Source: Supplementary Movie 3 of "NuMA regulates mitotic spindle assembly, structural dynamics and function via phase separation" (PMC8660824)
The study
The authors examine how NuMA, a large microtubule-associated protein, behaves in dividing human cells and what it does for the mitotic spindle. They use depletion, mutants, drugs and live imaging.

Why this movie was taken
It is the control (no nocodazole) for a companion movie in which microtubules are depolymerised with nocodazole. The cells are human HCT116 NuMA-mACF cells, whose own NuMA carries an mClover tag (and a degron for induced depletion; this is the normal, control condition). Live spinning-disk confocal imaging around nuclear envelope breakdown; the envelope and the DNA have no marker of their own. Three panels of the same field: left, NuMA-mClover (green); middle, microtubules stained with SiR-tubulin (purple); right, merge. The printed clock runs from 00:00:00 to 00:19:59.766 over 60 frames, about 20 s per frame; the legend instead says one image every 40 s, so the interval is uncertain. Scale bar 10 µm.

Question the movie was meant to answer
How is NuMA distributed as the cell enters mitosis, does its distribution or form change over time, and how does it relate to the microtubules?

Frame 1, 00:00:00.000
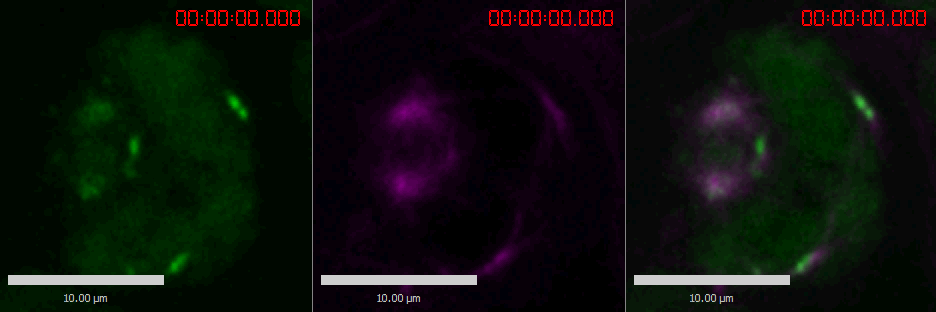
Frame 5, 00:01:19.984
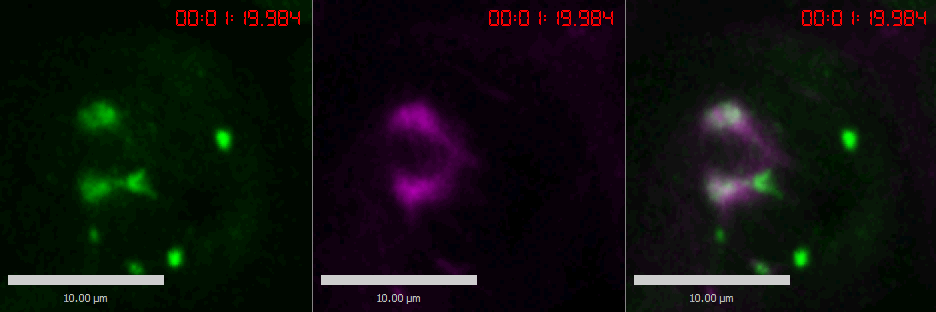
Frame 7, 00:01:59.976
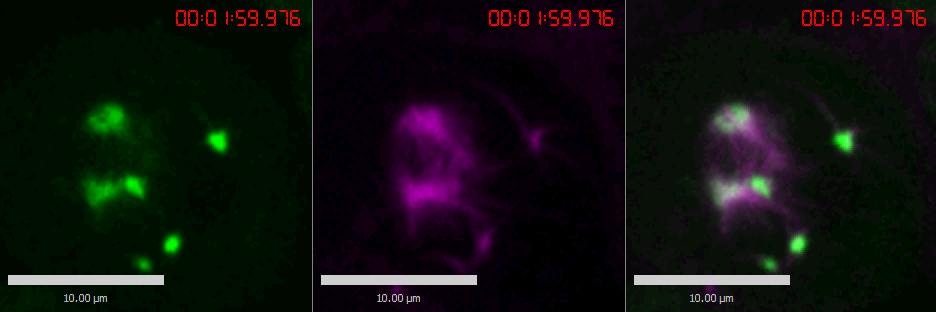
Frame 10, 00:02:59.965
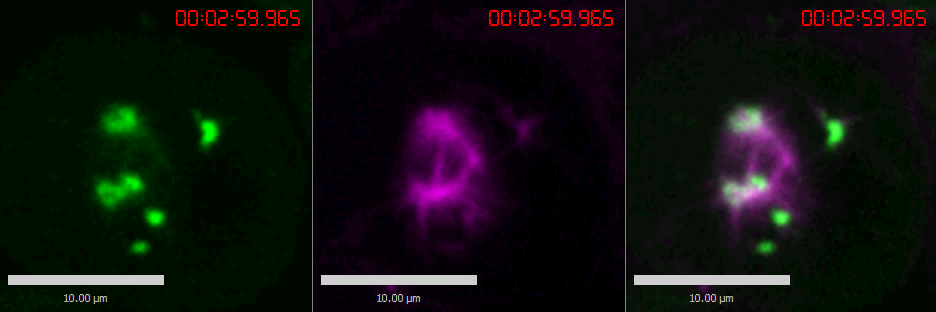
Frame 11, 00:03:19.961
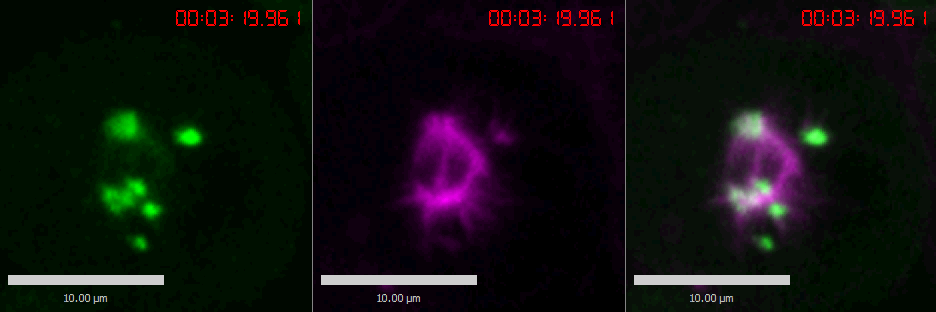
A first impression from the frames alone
NuMA loads first and most strongly on non-centrosomal foci, while the tubulin-rich asters are still faint. Seen: in frames 1-2 most NuMA is still diffuse in the nucleus, yet a few foci on thin edge bundles and on the inter-aster arc are clearly brighter than either aster, although the asters hold much more tubulin. The asters catch up by about frames 4-5. Known: NuMA binds near minus ends. Inference: if binding followed microtubule mass or centrosomal minus ends, the asters should lead. The foci may instead mark places where microtubules indent or breach the envelope, or non-centrosomal minus ends that meet NuMA first. The movie starts with foci already present, so their birth is missed.

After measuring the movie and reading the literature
NuMA packs densest at small off-centrosome foci
In one human cell filmed as its nucleus opened, the protein NuMA was denser on three small spots on thin microtubule bundles than on the two large microtubule asters, but the asters filled almost as early and held as much of it.

Three tests the idea needs could not be run: a depth stack, a marker of microtubule ends or centrosomes, and a marker of the envelope. The fourth, repetition, came out mostly against a brightness lead: it is clear at the first frame with foci in this cell and in 0 of 4 other movies with microtubules.

What is seen. When the nucleus of this cell opens, most NuMA is still a nuclear haze, yet three of three measured spots on thin bundles peak at 121-193 grey levels in frames 1-2, while both asters reach 78-90. Tubulin is the reverse. In frames 1-4 net NuMA per tubulin is 1.5-4.7 at foci and 0.4-0.9 at asters. There is no saturation in frames 1-2 and total green is constant. The contrast in density is real, though the tubulin channel jumps in depth in frame 5, so ratios are rough.

What goes against the wording. The broad asters already hold as much NuMA as single foci, or more. Half-filling comes between frames 1-2 for the far focus, 2-3 for the low focus and lower aster, and 3-4 for the upper aster. One focus leads, the other does not, and clipping flatters the foci. The asters do not catch up in peak density by frames 4-5.

Other cells. In Movie 12, four NuMA foci sit on four tubulin stars while the nucleus is full, but no separate aster is in view; two minutes later foci are brighter than the aster. In Movie 10, a mutant, only 2 of 7 rim spots outshine the asters, though all 7 carry more raw NuMA per tubulin. Movie 9 shows no early lead and 2 of 4 spots denser per tubulin. Movie 11 misses the opening. Without microtubules, in Movie 4, foci form mostly inside the nucleus.

Best reading. Released NuMA condenses into droplets on bundles or nodes at the nuclear surface and coats the asters more diffusely. That microtubules place the droplets, and that the nodes are acentrosomal minus ends, is inference.

Known work. The source paper shows this cell in Fig. 2a, and describes droplets at envelope breakdown that go to the poles and sort acentrosomal asters. Hueschen et al. showed NuMA at minus ends and aster centres after breakdown. Chinen et al. could not be opened. What remains is a density comparison in one cell. By-product: Fig. 2a supports the 20 s clock.

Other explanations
1. Geometry and depth (about 20% as main cause, likely a contributor). Compact foci look brighter than broad asters with equal or more NuMA, or the asters are partly out of plane. For: equal or greater amounts in asters; depth mismatch in frame 5; no brightness lead in Movies 9 and 11. Against: asters are bright in tubulin in frames 1-2, and NuMA per tubulin differs several-fold in this cell. Needs a depth stack; not available.
2. Envelope breaches let NuMA out first where microtubules indent or tear it (about 10%). For: foci lie at the nuclear surface; in nocodazole frames 1-5, 0.50-0.62 of the 13-18 weak dots lie within 1 µm of the edge against an area share of 0.35, with slightly more tubulin than random rim points (1.8-6.6 against about 0, spread 5.5-8.2). Against: once foci grow (frames 6-9) the edge share is 0.28-0.35 against about 0.38. Needs an envelope marker; untested.
3. A specific preference for non-centrosomal over centrosomal minus ends (about 5%). For: the ratio difference. Against: nearly joint filling, and SiR-tubulin measures polymer, not ends. Needs an end marker; untested.

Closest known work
PMC8660824 (source, opened): same cell, droplets then poles; lacks only the foci-versus-aster measurement.
PMC5706958 (Hueschen 2017, opened in passages), the nearest independent paper: NuMA is held in the nucleus before breakdown and concentrates at minus ends and aster centres after it. Differs: ends come from nocodazole washout or laser cuts; I found no comparison with centrosomal asters at normal entry in those passages.
PMC8047419 (review, opened in passages): cites Chinen 2020 on NuMA clustering and spindle bipolarity in acentrosomal cells.
Chinen et al. 2020 (PMC6960446, could not be opened): may be closer than any of these; the source says its NuMA condensates organise asters in early mitosis regardless of centrosomes.
PMC5778756 (search opening only): loss of peripheral microtubules after breakdown.
Left as new: one measured cell in which NuMA density per tubulin differs between foci and asters.

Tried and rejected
Bleaching or exposure change: rejected, total green flat over frames 1-9. Saturation behind the early contrast: rejected, none in frames 1-2. Strict "foci first" and "most strongly": not supported. A consistent brightness lead across cells: not supported. Kif2A as a centrosome marker in Movie 12: does not discriminate. Searches for NuMA foci at the nuclear surface during breakdown gave no direct match, but cover only titles and abstracts of open papers. Not possible here: depth stacks, end, centrosome or envelope markers, and frames before the foci appear.

